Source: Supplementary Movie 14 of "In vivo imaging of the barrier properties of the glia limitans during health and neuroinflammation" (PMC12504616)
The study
The authors made an Aqp4-mRuby3 knock-in mouse that labels the glia limitans, the astrocyte layer bordering the brain and spinal cord tissue, and use two-photon microscopy in living, anaesthetised mice to locate immune cells relative to it.

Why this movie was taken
It films OT-I CD8 T cells, which recognise ovalbumin, in the cervical spinal cord during neuroinflammation. The text indicates female Aqp4-mRuby3; VE-cadherin-GFP mice with ovalbumin in oligodendrocytes (ODC-OVA), given GFP OT-I cells, then infected with LCMV-OVA and imaged 6-7 days later. Red is AQP4-mRuby3 (glia limitans). Green is GFP in OT-I cells; VE-cadherin-GFP at vessel and leptomeningeal cell junctions may also appear green. After a title card, the left panel is a top view (XY maximum projection) and the right a side view (YZ). The clock, probably min:s, reads 41:10 in the last usable frame. Scale bars 10 µm. The blue and pink circles are not explained in the text available.

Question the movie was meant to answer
Where are the CD8 T cells relative to the glia limitans, and how, if at all, do they move over time?

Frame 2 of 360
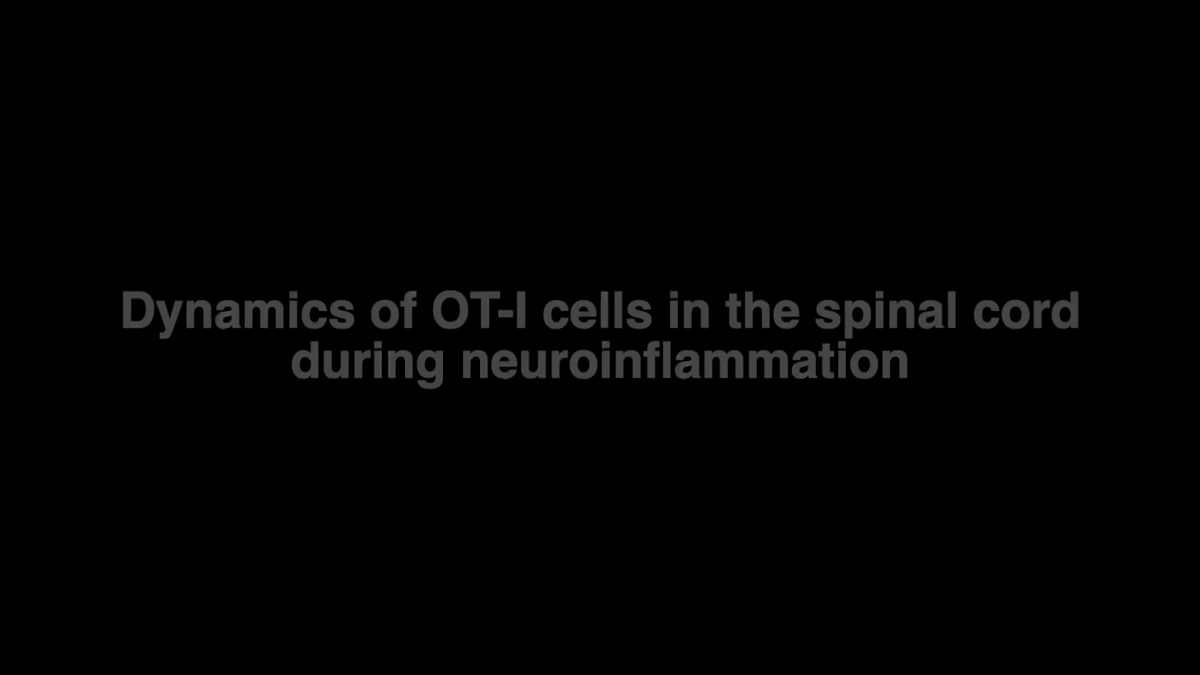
The astrocytes of the spinal cord seal its surface with flattened endfeet lying on a basement membrane, forming the glia limitans, and AQP4-mRuby3 marks it because this water channel is concentrated in endfoot membranes. Outside this layer lie the pia and the cerebrospinal fluid-filled subarachnoid space, where immune cells can patrol; inside lies the parenchyma, with its neurons and oligodendrocytes. Similar endfeet wrap the vessels that enter the cord. In other neuroinflammation models, T cells that leave the blood often gather outside this border, and they need further signals, such as antigen presentation, chemokines and protease activity, to pass it.

Here, the LCMV-OVA infection should prime and expand the GFP-positive OT-I CD8 T cells, whose receptor recognises an ovalbumin peptide on MHC class I. Oligodendrocytes make ovalbumin in these mice, so the T cells' target lies behind the barrier. The movie asks on which side the cells sit, and whether they crawl, stay put or cross. VE-cadherin-GFP may share their signal, so mobile cell bodies must be told apart from fixed junctions.

By design, the tissue is 6-7 days after infection, but this frame is only the title card, so it shows nothing yet about T-cell position, movement or barrier integrity.

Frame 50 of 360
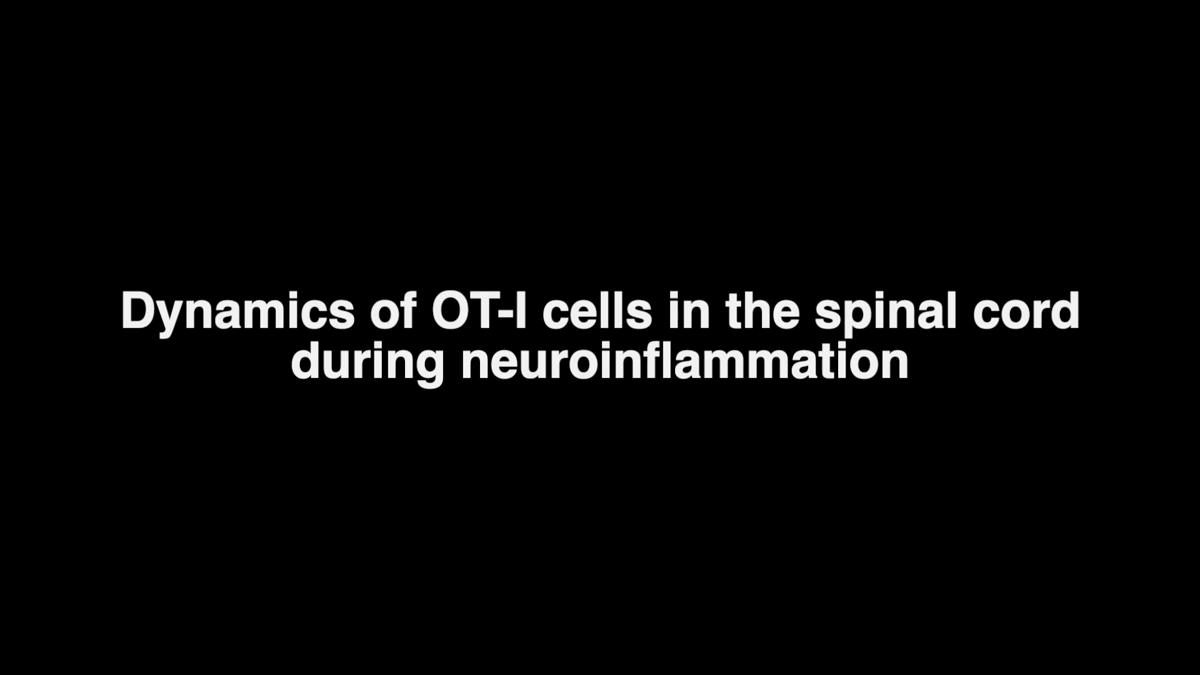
The OT-I cells and the glia limitans have not yet come into view: the movie is still on its title card, so this interval carries no evidence about where the T cells sit, whether they move, or whether the astrocyte barrier is intact. No tissue time has been shown either, so the absence of cells here says nothing about how many have reached the cord.

Once the tissue appears, the side view will be the more telling one. A T cell lying over the AQP4-mRuby3 layer in a top-view projection could be above, within or below it, and only its depth relative to the endfeet separates a cell in the subarachnoid or subpial space from one in the parenchyma. A crossing would need the same cell body to be followed from one side of that layer to the other.

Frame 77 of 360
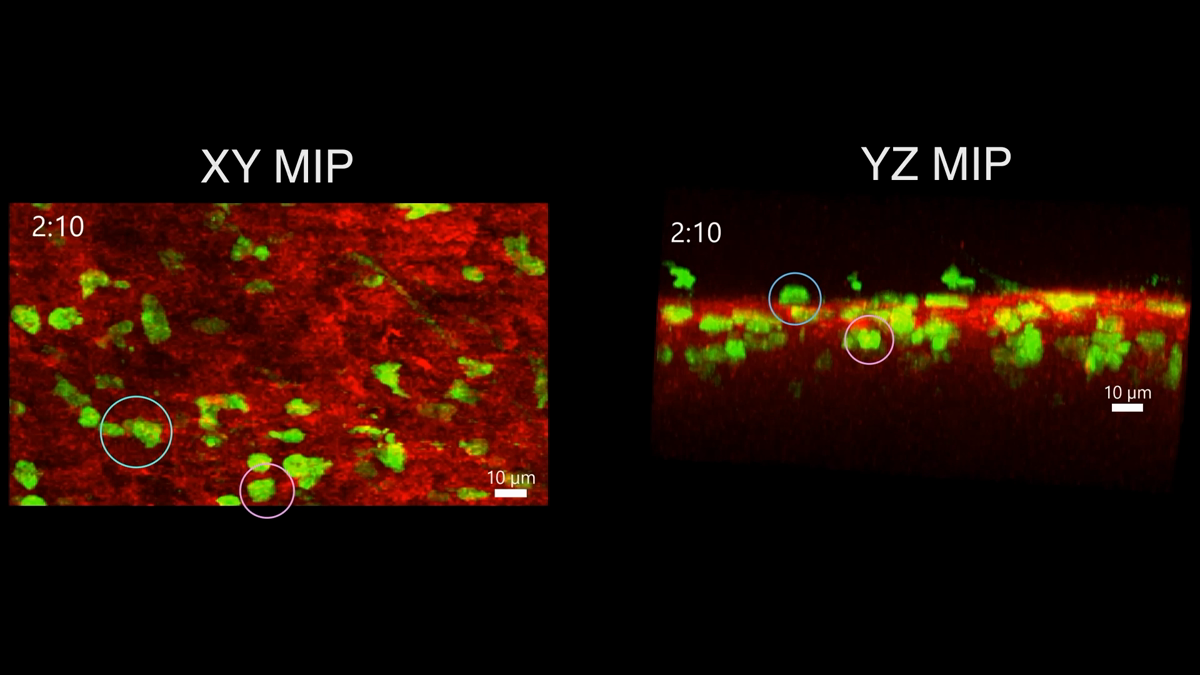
OT-I cells already occupy both sides of the glia limitans when imaging opens. In the side view, most lie within the AQP4-mRuby3 band or beneath it, reaching about 25 µm below its outer face, while a few sit on that face, where the pia and subarachnoid space lie. Many cells have therefore probably entered the cord earlier, although curvature of the surface can blur this boundary in a projection.

Between 0:00 and 2:10 many cells change shape and the pattern of cell bodies is largely rearranged, as expected of actin-driven crawling, but the gap is too long to match most individuals. The deeper cell ringed in the side view behaves differently: it stays rounded and almost in place. The cell ringed near the edge of the top view also holds still, but it lies about 12 µm away along the axis the two views share, so it is probably a neighbour. Recognition of ovalbumin could arrest such cells, but no contact partner is labelled. The circled outer cell reshapes without leaving the surface. A thin oblique line persists and is probably a fixed structure. No crossing is visible.

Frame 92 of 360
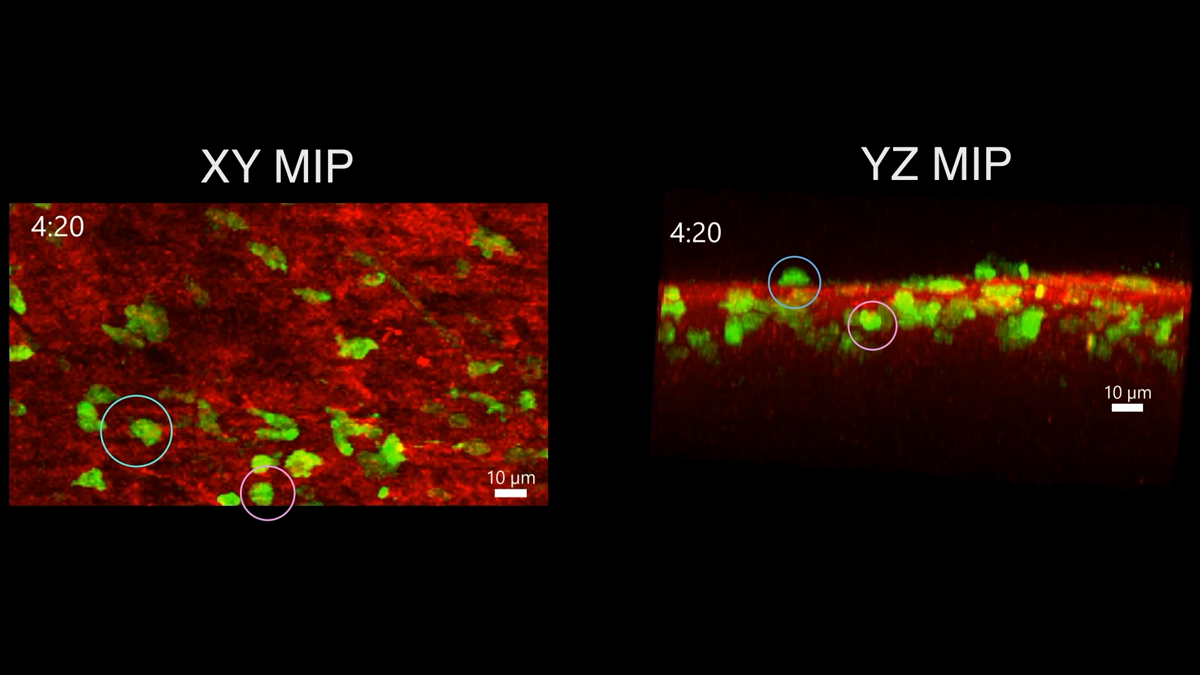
The OT-I cells keep redistributing, while the circled cells hold their ground on opposite sides of the barrier. By 4:20 the top view is again largely rearranged: a pair of cells near one edge has left its place, and an elongated cell's position is now occupied by a broader, clustered shape. In the side view the AQP4-mRuby3 band and the cells rise together by about 6 µm, so this is tissue or focus drift rather than T cells migrating outward.

Measured against the band, the circled outer cell still sits on its surface and the deeper one stays rounded just beneath. The neighbour touching the outer cell in the top view is no longer beside it, so cells close together in projection can differ in motility. Adhesion or antigen contact might hold the deeper cell.

Several other outer cells have vanished or shifted. They probably crawled along the meningeal face or out of the volume, but a step of just over two minutes cannot exclude entry. No crossing is traceable.

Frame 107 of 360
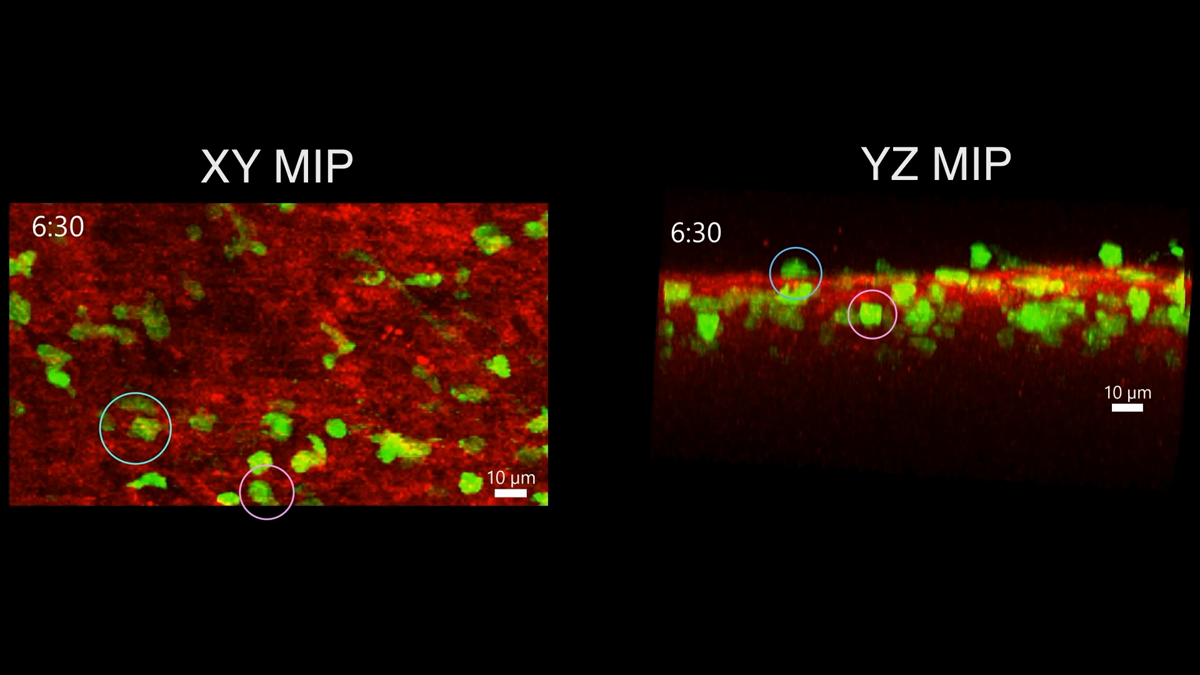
The OT-I cells remain split across the glia limitans, and most keep rearranging within the step from 4:20 to 6:30. On the meningeal side, two compact cells now stand clear of the AQP4-mRuby3 band. One is near the earlier outer cluster; the other is where no outer cell stood before. They probably crawled in along the pia or through the subarachnoid space, though exit from the cord cannot be excluded because no cell can be followed through the layer.

The deeper circled cell holds its depth beneath the band but looks more angular, so it is still remodelling its cortex while staying in place. In the top view, the ringed cell near the edge and three close neighbours also persist near their positions. This may be a local site of adhesion or antigen contact, but none of these interactions is labelled. The circled outer cell still rests on the surface as a dome, a little dimmer than before; a brighter profile has appeared beneath it, toward the inner side of the band, and could be another cell in projection, so this is not evidence of entry.

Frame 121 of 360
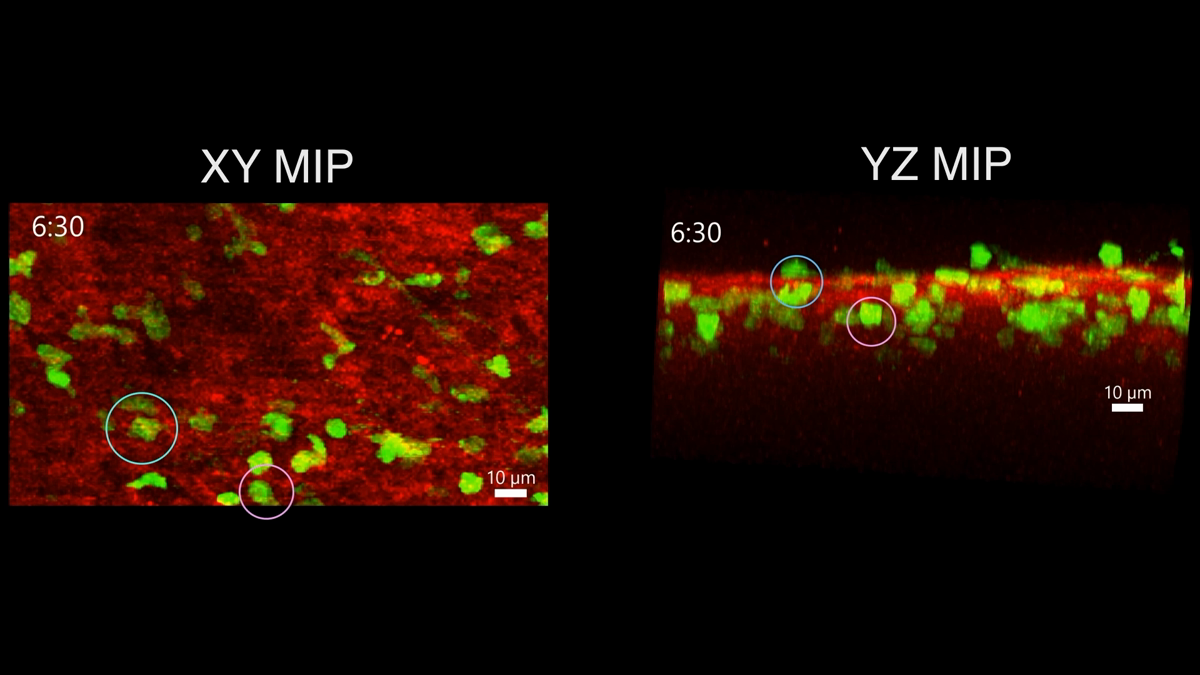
The OT-I cells and the glia limitans do not change here: the clock holds at 6:30 and the same tissue image is repeated, so this interval is a pause rather than a period of T-cell arrest. Only the circles are repositioned, so their downward shift in the side view is not cell movement toward the parenchyma.

The pause does sharpen the reading of the outer circled site. A dim, domed T-cell profile rests on the meningeal face, while a brighter one lies mainly at the inner edge of the AQP4-mRuby3 band, sending short projections up into it; a strip of endfoot signal separates them. One cell squeezing through a narrow gap could look like this, but so could two cells overlapping in projection. Only signal passing from one side to the other would tell them apart.

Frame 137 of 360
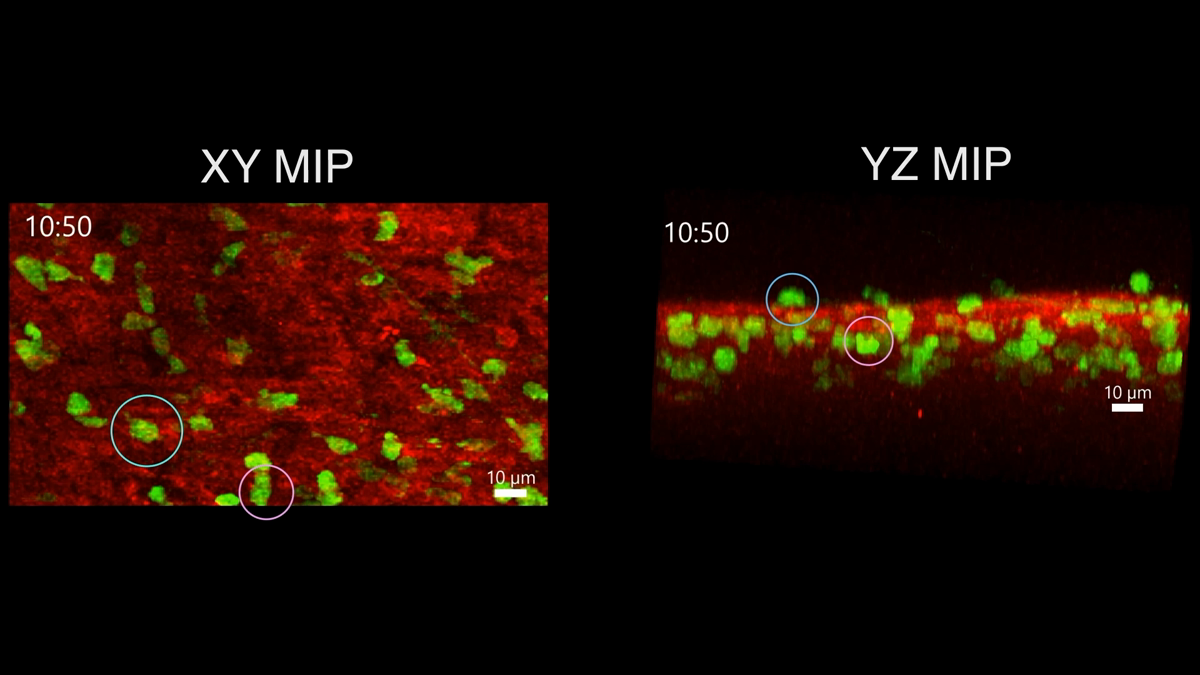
The OT-I cells keep crawling on both sides of the glia limitans, and the outer circled site now looks less like a cell squeezing inward. From 6:30 to 10:50 its dome becomes brighter and more compact on the meningeal face, while the bright profile beneath it largely disappears. Two overlapping cells, the inner one having crawled off, explain this most simply; outward passage is possible, but no continuous body is seen spanning the endfeet.

The AQP4-mRuby3 band and the deep cells sink together by roughly 9 µm, so this is drift rather than invasion. The deeper circled cell stays just beneath the band. The neighbour ringed in the top view lengthens without leaving.

The outer compact cells turn over quickly. One isolated cell at 8:40 matches, in both views, a displacement of about 11 µm from its site at 6:30, or some 5 µm/min if it is the same cell. By 10:50 that position is empty and another cell stands elsewhere. They probably patrol along the pia or detach into cerebrospinal fluid; in autoimmune neuroinflammation, T cells in the spinal subarachnoid space crawl at similar speeds, 4-5 µm/min (PMC10151683). Parenchymal clusters also reshuffle, suggesting brief contacts.

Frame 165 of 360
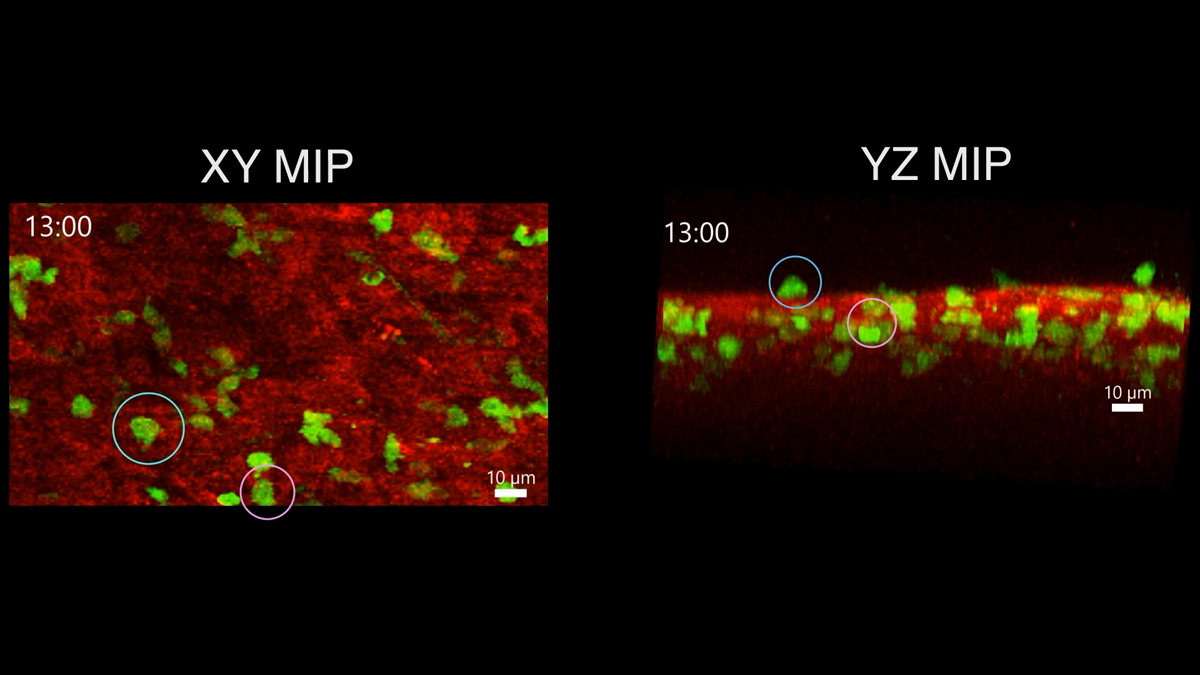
The OT-I cells continue to redistribute on both sides of the barrier, and the circled cells stay put while changing shape, so holding position does not mean they are inactive. On the meningeal face, the outer cell changes from a rounded dome to a peaked, flat-based profile, as expected of a cell adhering to the surface while it remodels its actin cortex. Little GFP lies directly beneath it, and its bulk has not sunk into the AQP4-mRuby3 band, which weakens the case for entry. Another outer cell, farther along and clear of the band, moves only 2-3 µm, so meningeal cells can pause as well as leave.

The deeper circled cell keeps its depth beneath the band. In the top view the ringed neighbour shortens, and two close cells beside it also remain. Prolonged contact at an antigen-rich site could hold them, but this is a guess.

Elsewhere in the parenchyma, a deep column of cells breaks up and another forms, reaching from the inner band downward. Its lobes may be several overlapping cells, so it is not evidence of crossing. One cell straddling the band's outer edge at 10:50 has probably shifted a few micrometres along the border by 13:00, with another cell beneath it; it shows no clear move inward.

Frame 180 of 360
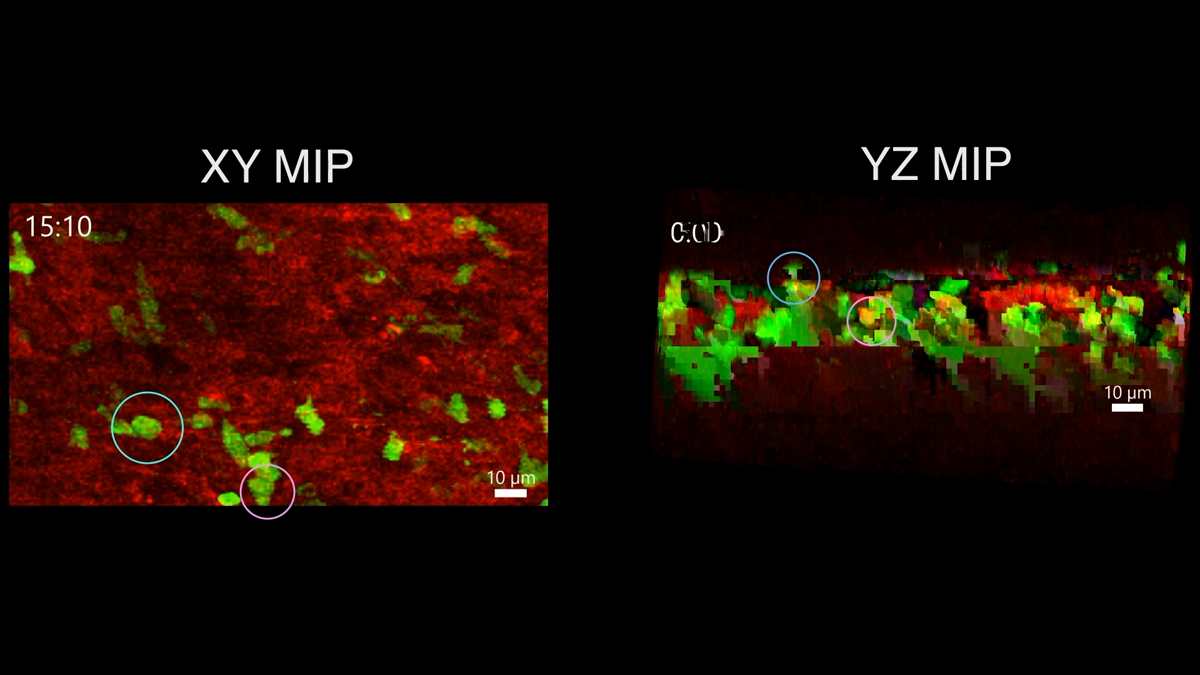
The OT-I cells continue to remodel and redistribute across the cord surface, but for this time point their side of the glia limitans cannot be judged, because the side view is corrupted. Its large blocks of GFP within and below the AQP4-mRuby3 band are a video-decoding fault, not mass entry or a breached barrier.

In the top view from 13:00 to 15:10, the outer circled cell stays in place but turns from a compact body into a sideways-elongated one with a short extension. It has probably repolarised while still attached, although the extension could be a neighbour. The cell ringed near the edge becomes wedge-shaped and now abuts a chain of neighbours, which may be contact or only overlap in depth.

Many other cells have left their positions, yet about as many remain in view, so cells are exchanging places rather than clearing the area. The oblique line I called fixed has faded, and serrated cell edges suggest tissue motion during scanning, so fine shapes deserve caution.

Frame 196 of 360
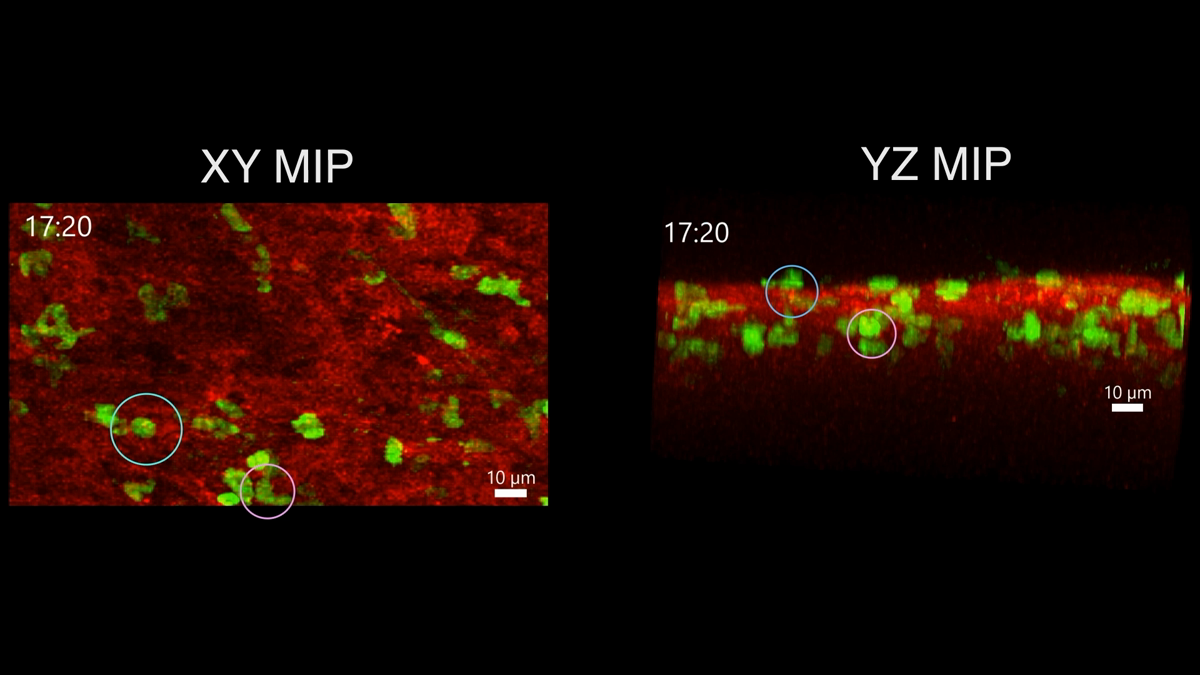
The OT-I cells still occupy both sides of the glia limitans at 17:20, and the restored side view shows a continuous AQP4-mRuby3 band with most cells within or just beneath it. The outer circled cell remains on the meningeal face, with a peaked body on a broad, flat base, while rounding up in the top view. It has probably withdrawn its earlier extension but stayed attached. A small overlap of GFP and AQP4-mRuby3 lies below it; this could be a fine process or another cell in projection, and the bulk of the cell has not moved inward.

The deeper circled cell keeps its depth and becomes more angular, with a second lobe, probably a neighbour, beneath it. In the top view the chain of cells that abutted the ringed neighbour has largely dispersed, so those contacts, if real, were brief. Elsewhere, spread, lobed cells appear among newly visible ones, while the cell that settled at the band's outer edge stays within about 1 µm of its place in the top view. The oblique line has returned, which supports a fixed structure that was briefly obscured. No crossing is traceable.

